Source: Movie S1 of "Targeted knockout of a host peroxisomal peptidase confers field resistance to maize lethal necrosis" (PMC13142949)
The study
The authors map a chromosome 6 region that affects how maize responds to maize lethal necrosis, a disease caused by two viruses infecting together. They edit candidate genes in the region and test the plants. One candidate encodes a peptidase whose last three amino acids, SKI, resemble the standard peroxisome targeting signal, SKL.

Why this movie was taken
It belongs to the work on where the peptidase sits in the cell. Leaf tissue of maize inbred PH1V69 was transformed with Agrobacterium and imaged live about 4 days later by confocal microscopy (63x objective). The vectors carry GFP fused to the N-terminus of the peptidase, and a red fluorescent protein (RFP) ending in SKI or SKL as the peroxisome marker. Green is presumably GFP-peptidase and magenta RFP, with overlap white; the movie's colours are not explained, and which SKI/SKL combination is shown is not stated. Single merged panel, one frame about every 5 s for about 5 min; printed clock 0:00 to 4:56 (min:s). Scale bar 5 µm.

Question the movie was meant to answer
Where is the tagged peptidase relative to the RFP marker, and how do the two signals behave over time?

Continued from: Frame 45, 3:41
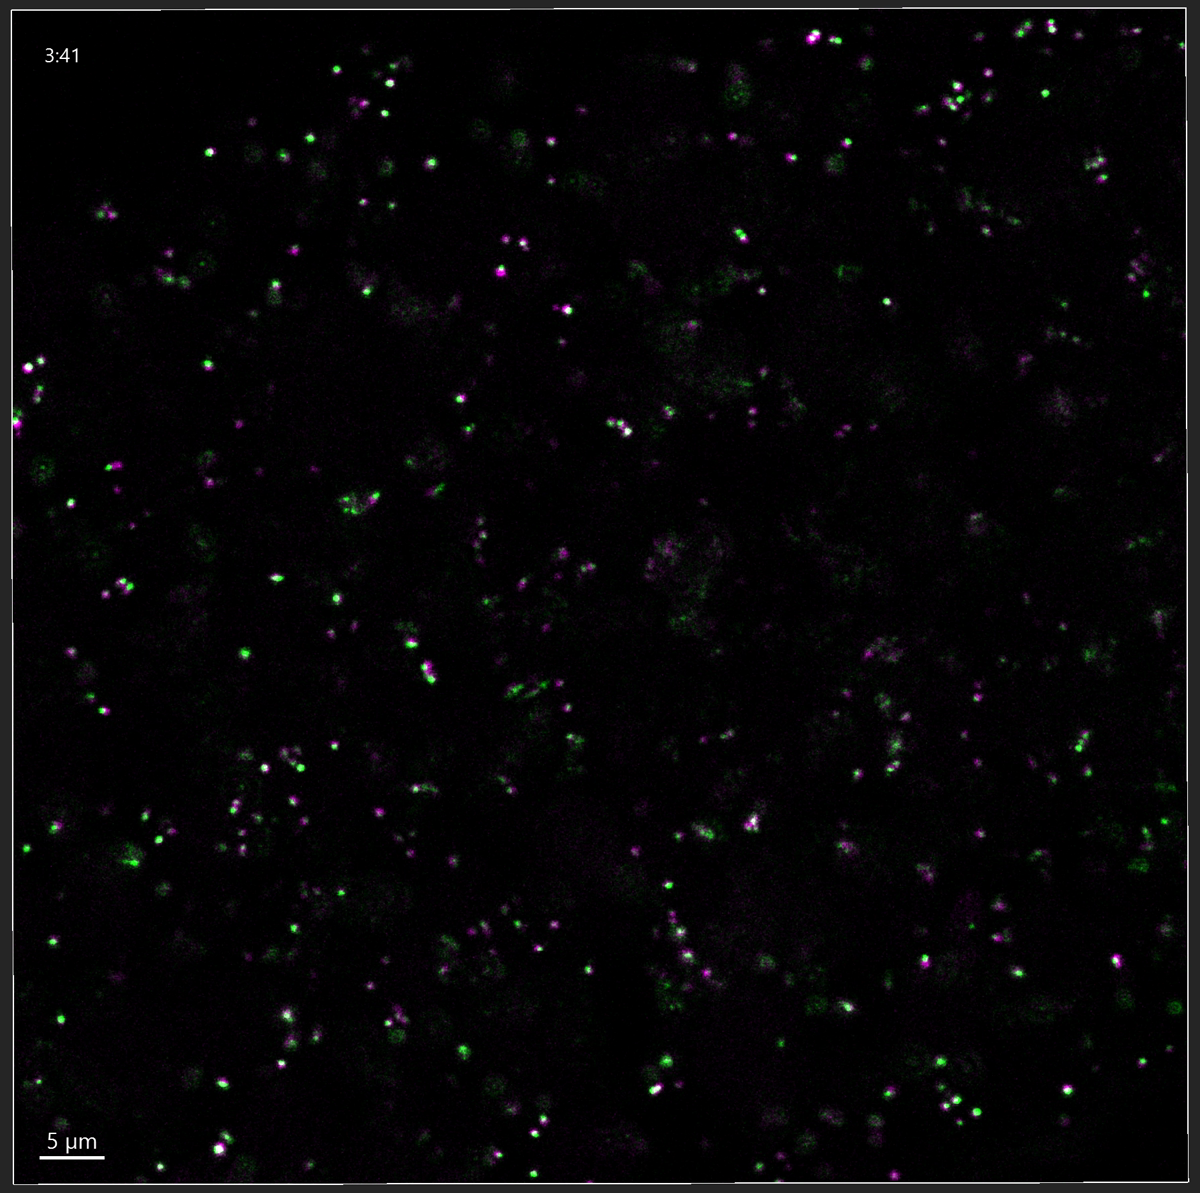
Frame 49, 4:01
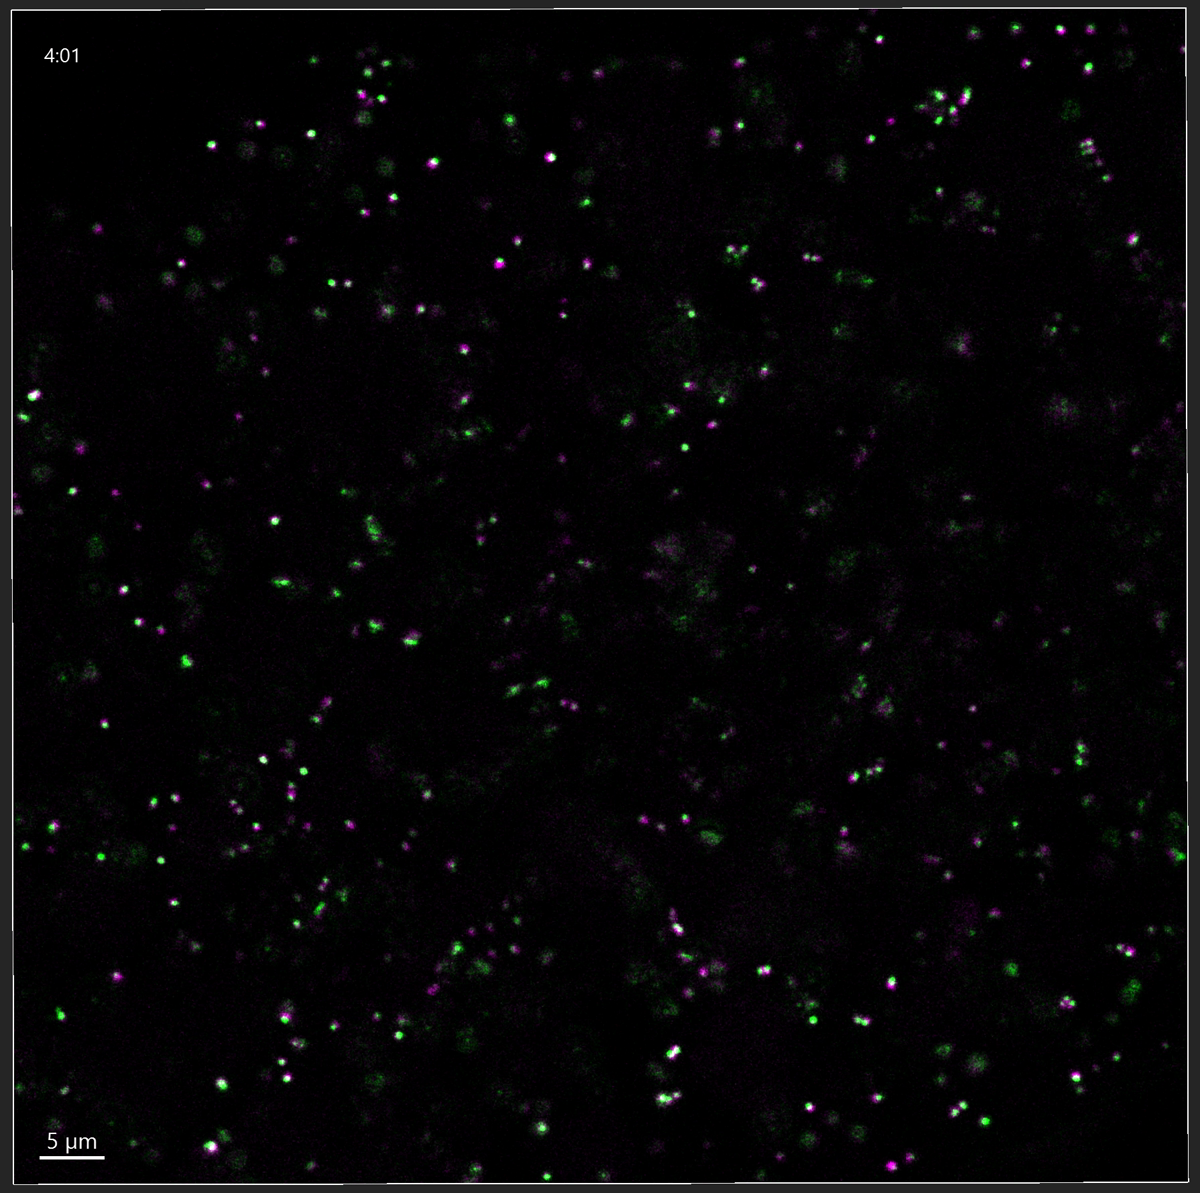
Peroxisomes again mix short steps with local holding, and one couple travels while keeping its spacing. In the left part of the tissue, a GFP-rich punctum and an RFP-rich one stay about 0.6 µm apart from 3:41 to 3:56 while advancing roughly 0.6-1.3 µm every 5 s. GFP leads, but moving puncta in general show no GFP lead, so a delay between channels explains this poorly. Two peroxisomes with unequal cargo, held together, are likelier.

Farther in, a blurred, GFP-rich body drifts about 1 µm by 3:51 and then fades. A sharp couple, again GFP ahead of RFP, appears nearby at 3:51 where a faint blur had been. It steps about 1.2 µm by 3:56 and is gone by 4:01, leaving a separate GFP-rich body that had stayed beyond it all along. Passage through focus with one short step explains this better than a single long run.

The fixed GFP-rich body nearby stays put. A GFP-rich cluster between them shifts about 2-2.5 µm and narrows, perhaps with a local cytoplasmic strand.

Closer to the centre, three touching, mostly double-labelled organelles close into one unresolved GFP-rich body by 3:51, then blur in place. Stacking and loss of focus explain this without fusion or a change in cargo.

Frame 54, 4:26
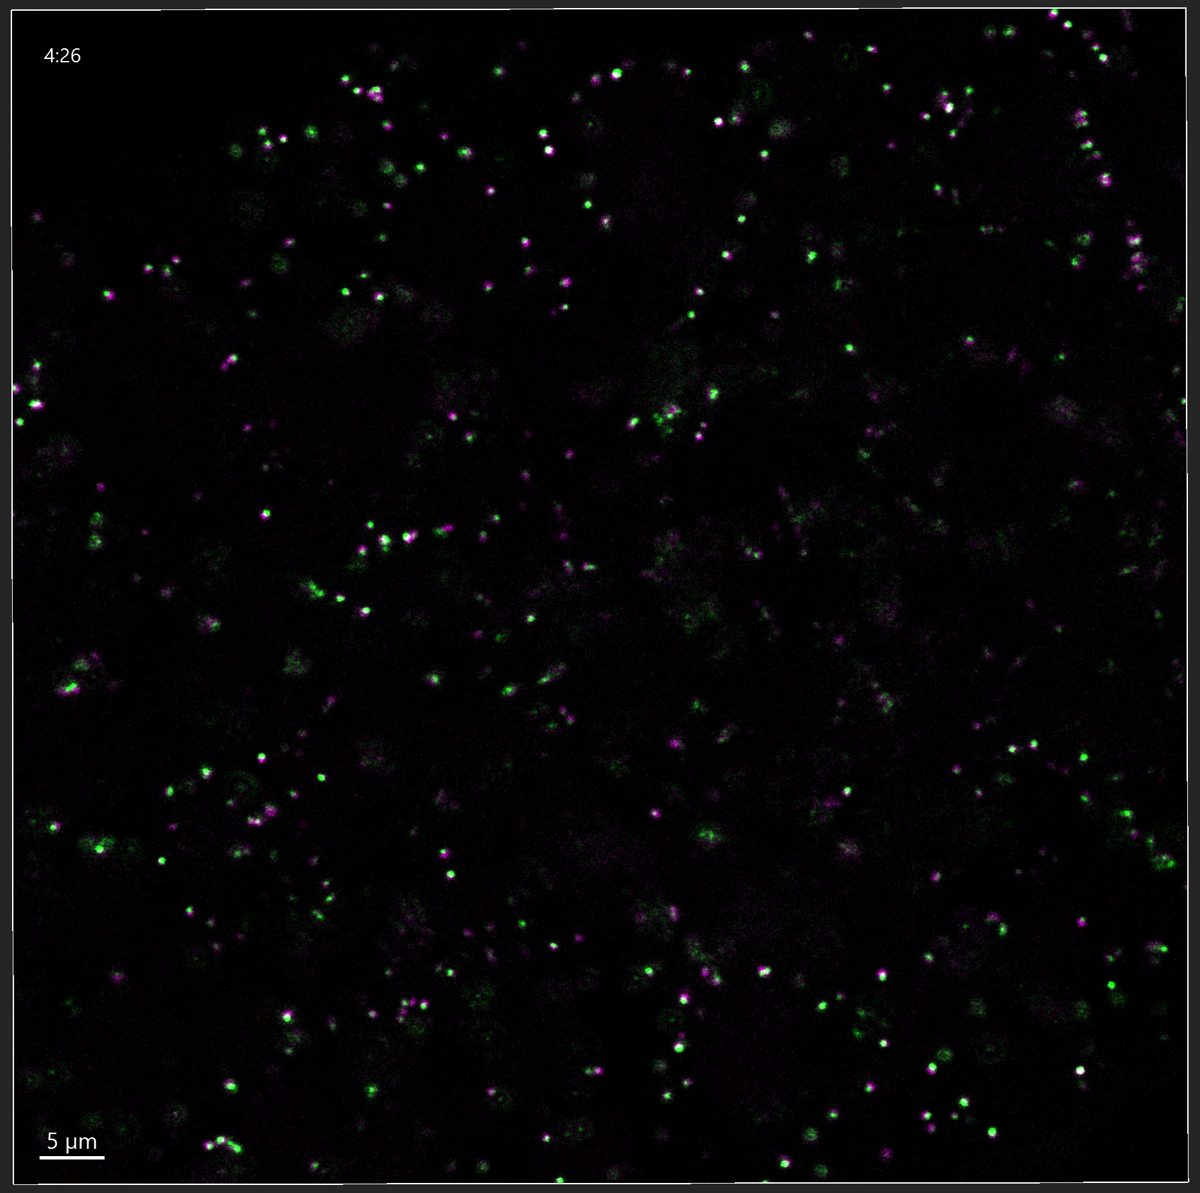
Peroxisomes are again being drawn from clusters into lines, and GFP-peptidase stays with the RFP marker as they spread. In the left half of the tissue, the blurred GFP-rich cluster sharpens by 4:21 into touching puncta with clear RFP; by 4:26 they belong to a row about 7 µm long, or 10 µm if two puncta beyond it are included. Twenty seconds is short for import, so that GFP bias probably reflected focus, and I now read the cluster as peroxisomes. The row may mark an actin bundle or cytoplasmic strand.

Nearer the upper-left edge, one double-labelled body resolves into two touching ones by 4:06. A blurred, GFP-rich body approaches by about 2 µm to 4:11, and by 4:16 three members form a short row. By 4:21 a GFP-rich body and a double-labelled one stand about 3.7 µm apart. Arrival of a third organelle followed by separation explains this without fission.

Left of centre, a column of four loses its upper two members by 4:26. To its right, a slanting line spreads to about 8 µm while its lowest, GFP-rich member barely moves, so neighbours can be transported past a locally held organelle.

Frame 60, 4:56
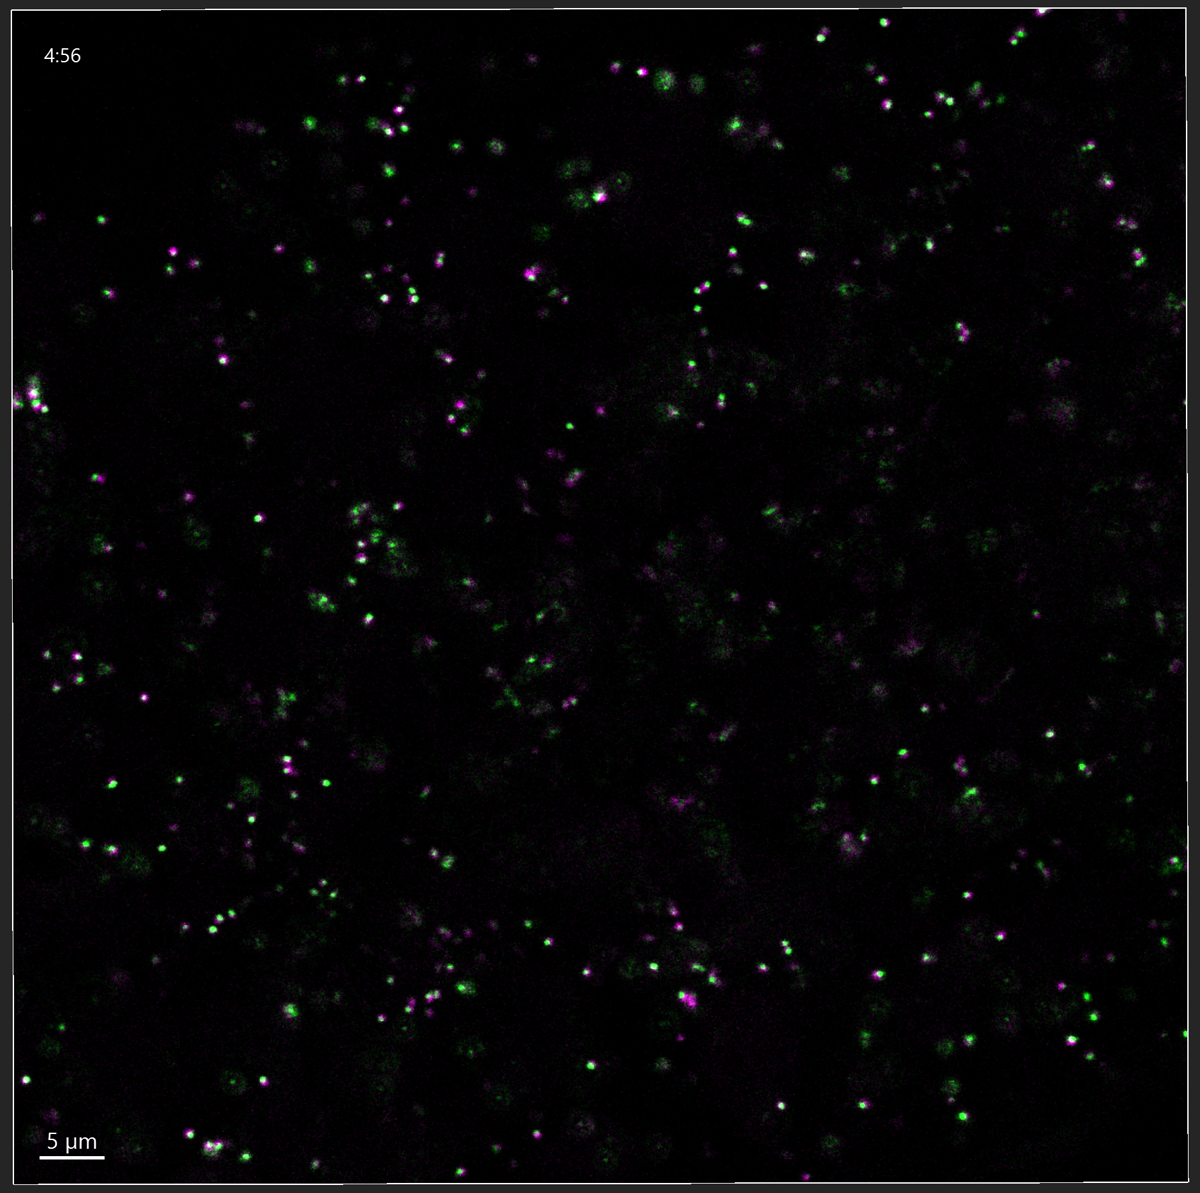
Peroxisomes end the movie as they began, regrouping quickly in some places and held in others, with GFP-peptidase and the RFP marker still mostly together. In the left half of the tissue, the row bends by 4:36 and by 4:41 becomes a short column beside a blurred, GFP-rich cluster, so any shared strand or actin bundle was short-lived there. The slanting line to its right also loses its order: its top member keeps its place until about 4:51, but lower ones blur or move by 4:41 and new bodies appear beside it. Between them, a double-labelled pair barely moves while two others appear just above by 4:36 and stay.

Higher up, several double-labelled organelles close into a tight knot by 4:51. At 4:56 an RFP-rich cluster lies about 2 µm away, where a blur had been; the knot may have moved, or the blurred group may have sharpened.

Over five minutes RFP fades more than GFP, by about 28% against 16%, probably from bleaching, so more puncta now look GFP-rich without any change in cargo. Shared travel and little diffuse signal support a peroxisomal peptidase. Without an SKI-deleted control, this movie cannot show that SKI drives import, and some single-signal puncta remain unidentified.

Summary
Peroxisomes import finished proteins from the cytosol and, in plants, are usually moved along actin by myosin. In these maize leaf cells, GFP-peptidase and the RFP marker are already concentrated in small puncta at 0:00. Little diffuse signal appears later, so the movie shows the result of import rather than import itself. Nearly all bright puncta carry both proteins and keep them while moving.

Transport is stop-and-go. From one frame to the next, about half the double-labelled puncta stay within 0.5 µm, and most others are found within 2.5 µm. Clear runs reach about 0.25-0.6 µm/s, then pause while neighbours stay put (0:10-0:20, 0:50-1:00); one cluster runs about 6 µm by 3:05. In tobacco epidermis peroxisomes average about 0.8 µm/s and are slower in mesophyll (PMC13012880); 5 s sampling would hide fast runs here. Peroxisomes gather into knots (1:15), form lines (1:45, 4:26) and disperse within seconds, while others hold their place. This fits intermittent actin-myosin engagement, locally moving cytoplasm and brief tethering, though neither cytoskeleton nor tethers are labelled. Fusion and fission are not demonstrated. Many apparent losses or cargo changes fit organelles moving through focus.

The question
The movie answers it well for location, only partly for cause. About 97% of the brightest puncta in either channel have a partner within 0.5 µm in the other, from start to end, against 2-3% by chance, and the pairs travel together (0:10-0:20, 0:50-1:00, 2:15-2:20). That supports a peroxisomal peptidase better than overlap in one frame would. Both signals stay punctate, and no cytosolic pool builds up.

RFP fades more than GFP (about 28% against 16%), probably by bleaching, so the share of all GFP puncta with detectable RFP falls from about 80% to 70% while RFP puncta keep their GFP. The small side-by-side offsets have no common direction, mostly change from frame to frame and do not follow the direction of travel, so neither misalignment nor a simple delay between channels explains them. A few GFP- or RFP-dominated puncta persist. Nor can the movie show that SKI drives import: no SKI-deleted peptidase is shown, and if the marker also ends in SKI, it is not an independent reference.

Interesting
1. Peroxisomes sometimes move as local convoys. A cluster and a neighbour 2 µm away step together by 2:45, but the cluster then runs on to 3:05 while the neighbour stays. Across the field, neighbours show no general tendency to move in parallel. Travel of the cluster itself is fairly clear; a strand shared with the neighbour is a low-confidence idea. Labelling actin and cytoplasm with faster 3D imaging, then inhibiting actin or myosin, could test it.

2. Some sites hold peroxisomes. The RFP-rich group near the centre rearranges without leaving between 1:00 and 3:21, and double-labelled bodies occupy one left-edge site at 1:00, 2:00, 3:21 and 4:56. Even three to four minutes later, double-labelled puncta are about 2.5-3 times denser within 0.5 µm of an earlier one than in the surroundings. Tethering to chloroplasts or ER, or a cytoplasmic pocket, could explain this. Site preference is clear, its cause unknown; co-label those organelles and test tethering with optical tweezers.

3. Neighbouring puncta may differ in cargo. A stationary body keeps GFP and RFP on fixed sides through 0:30 and separates further by 0:45, and a travelling couple keeps them about 0.6 µm apart from 3:31 to 3:56 whether it pauses or moves. This suggests touching, unequally loaded peroxisomes. Such lasting separations are rare; confidence is moderate. Test with simultaneous channels, bead calibration, swapped fluorophores and z-stacks.

